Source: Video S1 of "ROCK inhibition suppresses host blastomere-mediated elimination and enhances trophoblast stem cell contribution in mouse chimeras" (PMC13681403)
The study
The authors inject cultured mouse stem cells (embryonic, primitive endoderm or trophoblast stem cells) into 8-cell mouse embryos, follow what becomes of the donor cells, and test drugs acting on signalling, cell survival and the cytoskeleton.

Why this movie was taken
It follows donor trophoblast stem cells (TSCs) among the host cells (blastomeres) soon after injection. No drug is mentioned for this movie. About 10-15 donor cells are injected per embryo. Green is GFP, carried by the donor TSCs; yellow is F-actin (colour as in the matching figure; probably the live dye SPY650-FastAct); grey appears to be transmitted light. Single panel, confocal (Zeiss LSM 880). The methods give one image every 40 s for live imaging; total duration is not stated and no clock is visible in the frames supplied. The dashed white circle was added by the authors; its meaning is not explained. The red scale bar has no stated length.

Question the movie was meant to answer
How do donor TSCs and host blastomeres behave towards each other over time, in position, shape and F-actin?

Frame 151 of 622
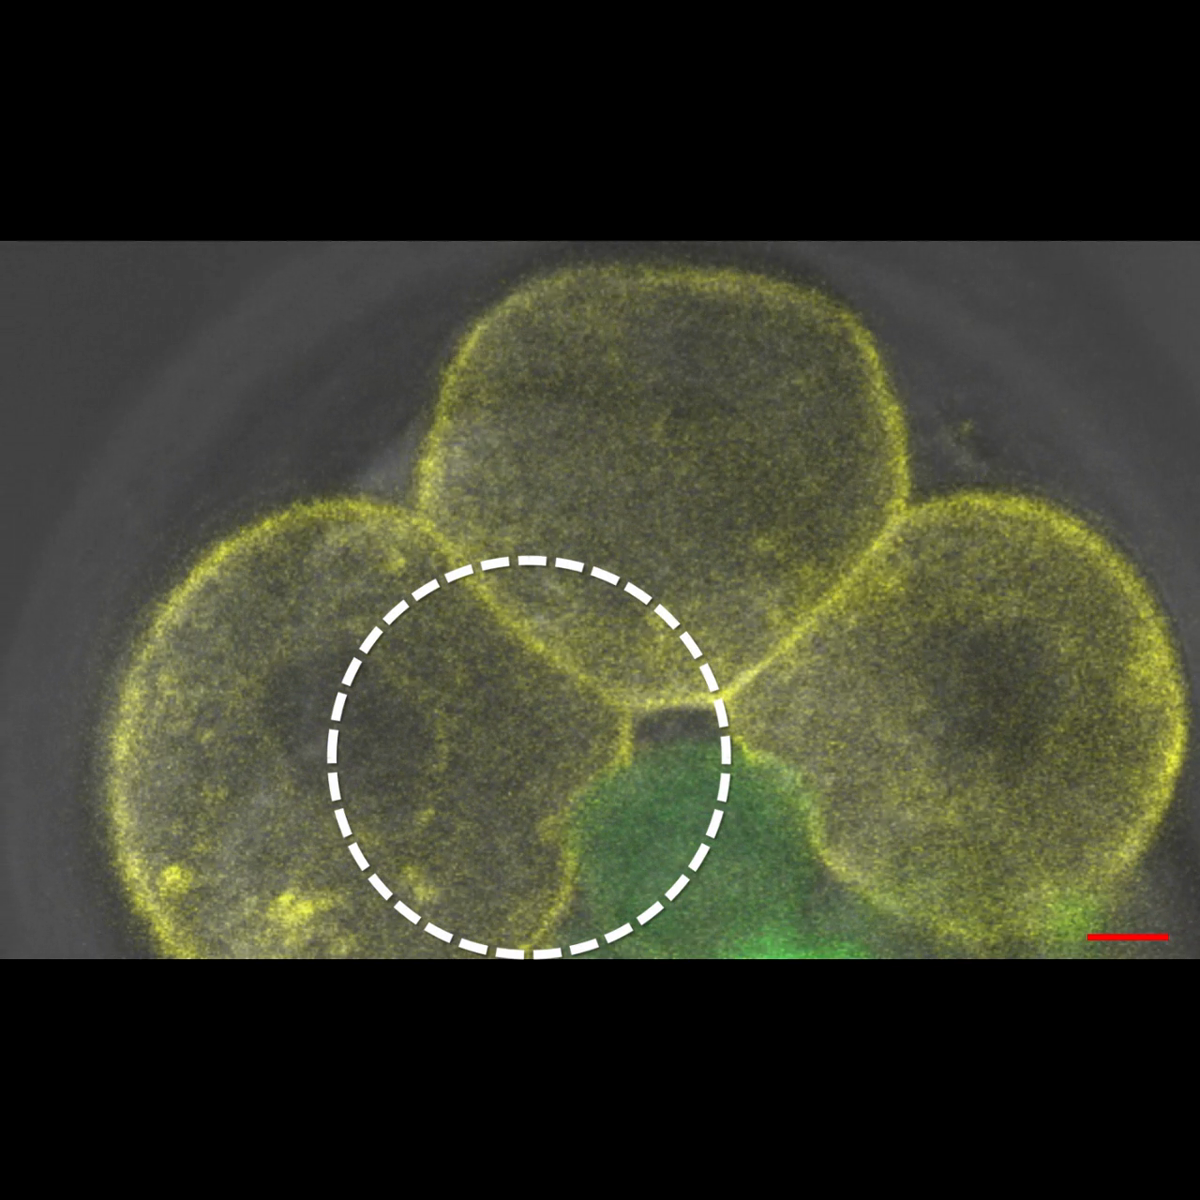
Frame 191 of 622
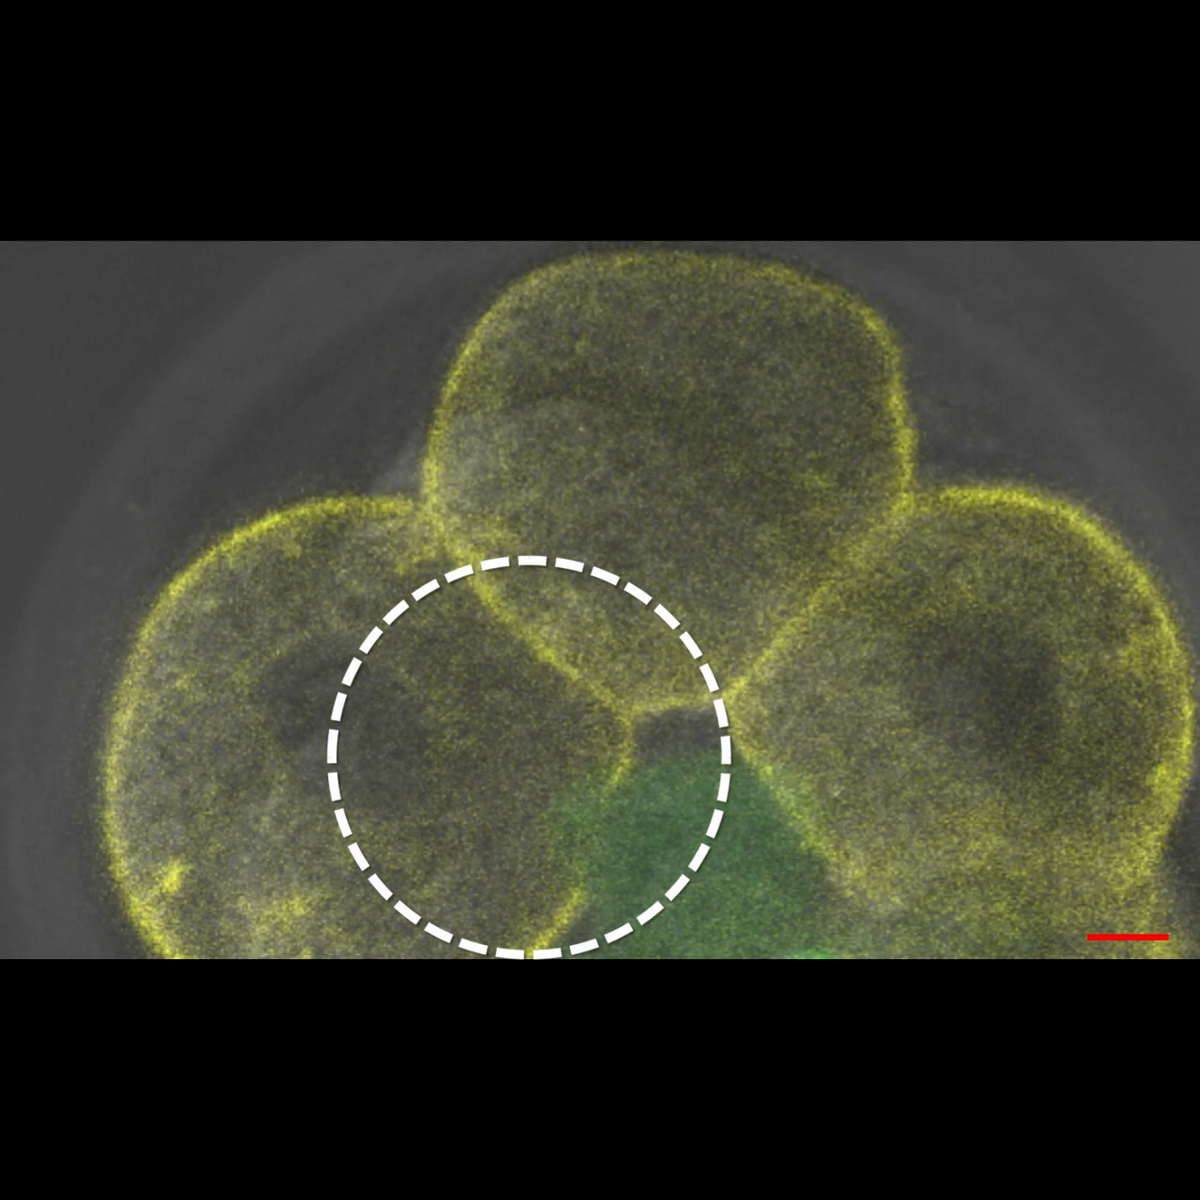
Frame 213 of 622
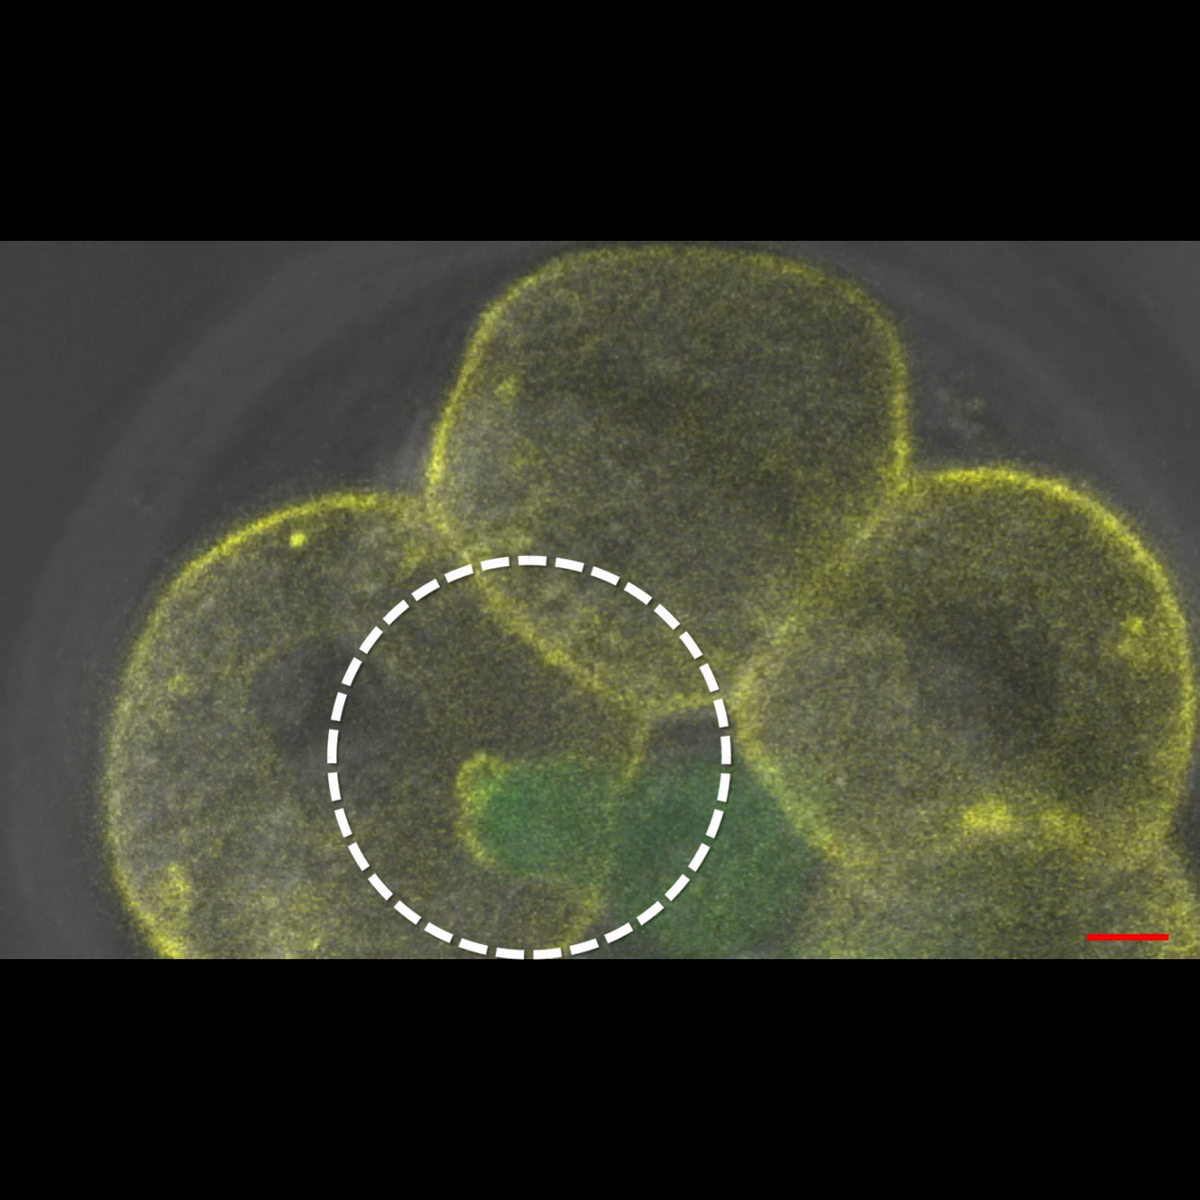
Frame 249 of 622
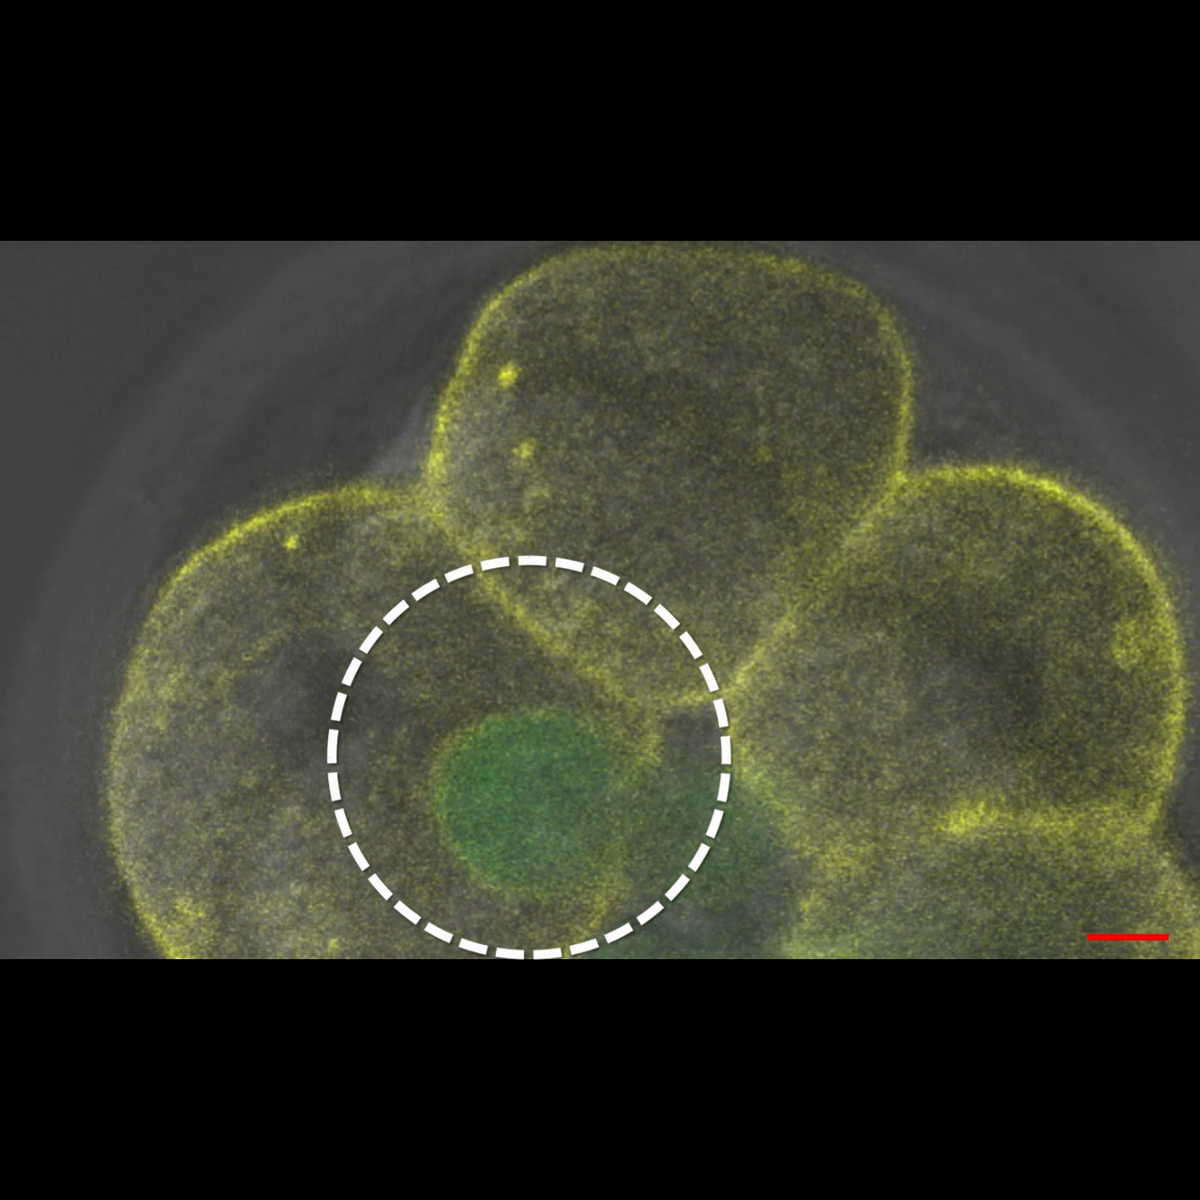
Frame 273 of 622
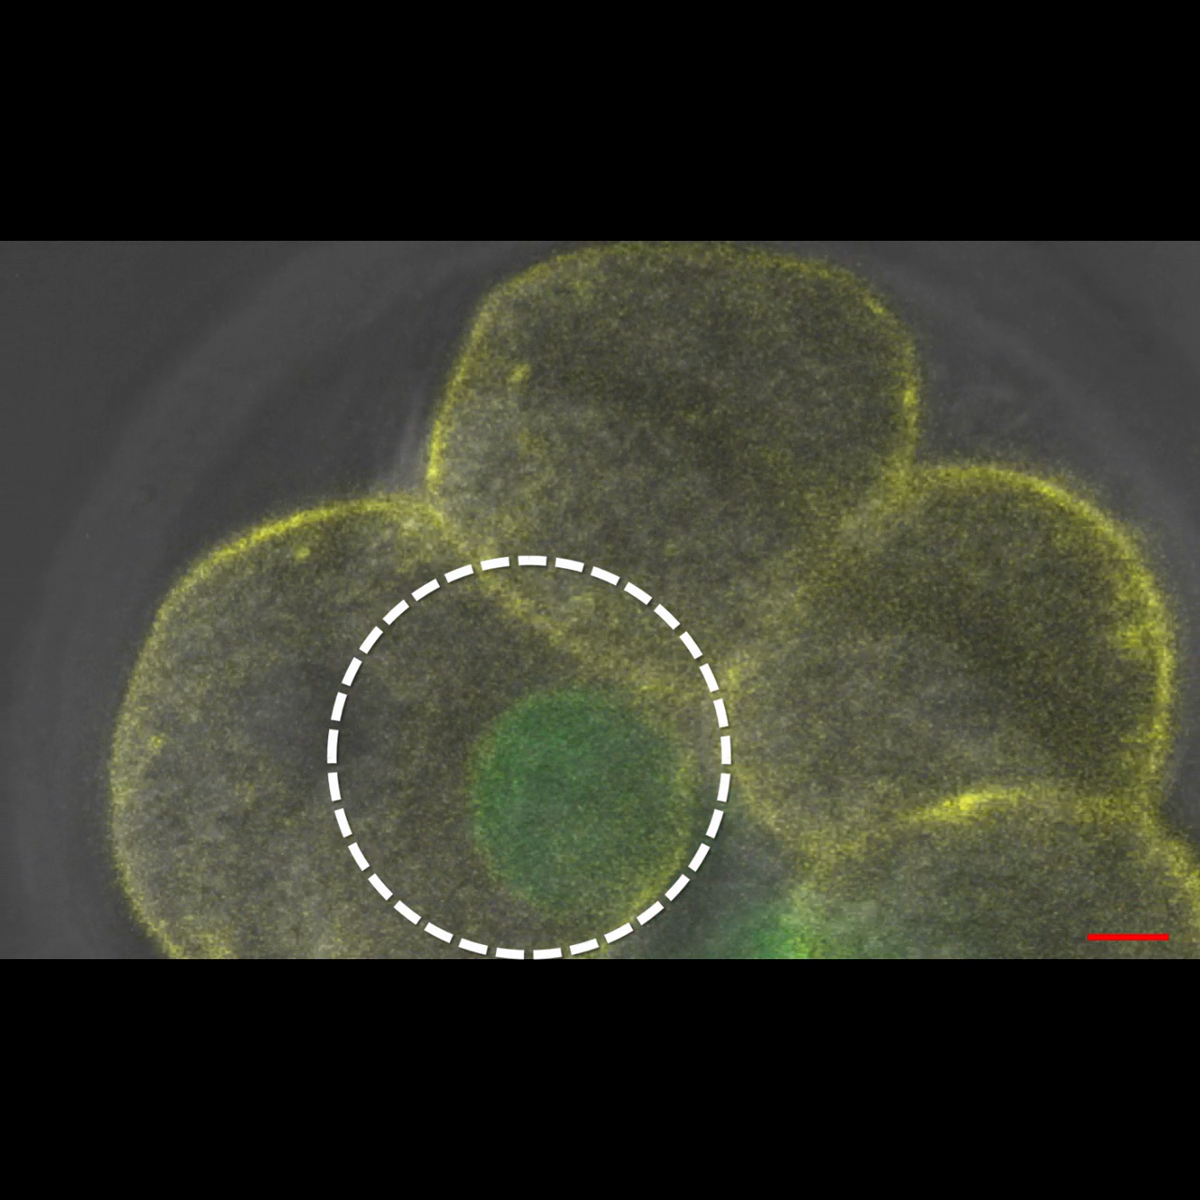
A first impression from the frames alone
A whole donor TSC appears to pass into a single living host blastomere. Seen: the TSC lodged in the gap sends a lobe across the host border (192-209). The lobe lengthens (213-226) and becomes a large round body joined to a shrinking remnant in the gap (244-249). By 261-273 the gap GFP beside it is almost gone and the body lies inside the host outline, where it stays to the end. GFP gained inside roughly matches GFP lost outside, and the neighbouring hosts change much less. Inference: this is cell-in-cell entry, by host engulfment or by donor invasion. It takes only about five images, probably a few minutes. Injected stem cells would be expected to sit between blastomeres or be excluded, so ending up inside one would be a very different fate and could explain loss of donors from chimaeras. One plane does not prove full enclosure.

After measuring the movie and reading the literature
Injected stem cell slips inside an embryo cell
In one embryo, over about four consecutive image intervals, one green trophoblast stem cell moves from the gap between embryo cells into a round pocket that appears to lie within one of them, which is the very event the paper made this video to show.

What cannot be tested comes first. This movie has one optical plane, no membrane marker and no z-stack, so full enclosure is inferred, and nothing filmed separates host from donor as the driving cell. All claims rest on 1 donor cell in 1 embryo; neither of 2 other movies gives a clear repeat.

The observation itself is confirmed. A green trophoblast stem cell in the gap between blastomeres pushes a lobe across the border of the large left-hand host and within four image intervals becomes a round body inside that host's outline. The 622-frame file contains about 31 images, each shown 20 times. Over images 10-14, green signal on the host side rises from 184 to 773 while the gap side falls from 877 to 287, with a near-constant sum; moving the dividing line does not change this. Before and after these images the sum is not constant, because other green cells cross the plane. Field shifts are 7 px or less and sharpness is stable over images 10-13, though it falls later.

The interpretation is partly supported. Cell-in-cell entry is the best reading, helped by dissociated blastomeres containing green bodies in other embryos. Sealing is about even odds. Later fading of the green body is no greater than fading of the F-actin channel, so digestion is not shown. That this explains donor loss cannot be judged from one cell.

One detail remains. F-actin at the lobe tip, relative to host cytoplasm, dips from 2.1 to 1.5 as the lobe starts and is 3.6 in image 12, at all three thresholds tried. A no-entry contact of the same donor stays at 3.0-3.9, so the dip is unusual and the peak is not. The rim's position does not say whose actin it is.

The source paper already reports the event: Video S1's title says engulfment by membrane invagination, and Fig S2A marks this cell with arrows. The authors favour host phagocytosis and do not mention entosis, in which the inner cell uses ROCK to enter. Their ROCK-inhibitor results fit either view. Fewer protrusions and less migration of TSCs lean towards the donor; failed donor-only pretreatment leans towards the host.

Mmc3 does not resolve host borders, and mmc4 carries a clock running backwards. Time stamps in the paper disagree, so the duration is four intervals: about 3 minutes at 40 s, about 6 at the Fig S2A spacing. Verdict: a sound observation of low discovery value.

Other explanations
1. Donor-driven, entosis-like entry, about 0.2 as main driver. FOR: entry at an actin-poor patch, with the rim appearing only after the lobe (n = 1); actin and ROCK dependence with no detected effect of PI3K or Src inhibitors on donor retention; ROCK inhibitors cut protrusions on TSCs (Fig 3G-H, cells that look isolated) and TSC migration. AGAINST: no actin-rich rear or blebbing seen on the donor; 12 h donor-only pretreatment did not raise retention (Fig S3D), a weak test because such inhibitors wash out (general knowledge).
2. Open surface fold, or donor above or below the host: about 0.3 for incomplete sealing. FOR: single plane; border visible across the lobe. AGAINST: closed-looking rim in images 14-16 and persistence.
3. A second TSC coming into focus, about 0.07. FOR: other GFP cells do enter and leave this plane. AGAINST: continuous lobe and matched transfer in images 10-14.
4. Drift, about 0.03. AGAINST: a check.
5. Reversed playback, about 0.05. FOR: mmc4's clock counts down. AGAINST: F-actin fades in playback order as in clocked mmc3; Fig S2A stamps increase in the same order.

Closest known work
Nearest: PMC13681403 (opened), the source: same embryo, same event, same reading. Left as new: only the order of F-actin at the entry site in one event, and the unmentioned entosis alternative.
PMC8085119 (opened, passages): mouse blastocyst cells engulf apoptotic neighbours; differs in stage and dying targets.
PMC11059358 (opened, passages): entosis review; ROCK and actin inhibitors block entry, ROCK is needed in the inner cell, not the host; cites an entosis-like process at mouse implantation (Li 2015, not opened).
PMC4091095 (opened, passages): live entosis in MCF10A cells with blebbing and actin at the rear of the invading cell, blocked by Y-27632; here actin appears at the leading tip.
PMC6695441 (search result only, not opened): non-professional phagocytosis by normal cells.

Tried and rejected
Stage drift, focus jump, repeated frames and a second cell drifting into view were tested and do not explain images 10-13. Threshold choice and placement of the dividing line were varied; the trends hold. My first wording of an actin 'flare' was withdrawn: against a no-entry contact in the same images the peak is ordinary and the preceding dip is what stands out. Assigning the rim to the host was weakened by the same call. Digestion of the donor was looked for and is not shown. Reversed playback is unlikely for this movie. Whether mmc4 is reversed or mislabelled is left open: its brightening during playback fits reversal, but cells look smaller and more numerous later in playback, as forward development would (by eye).

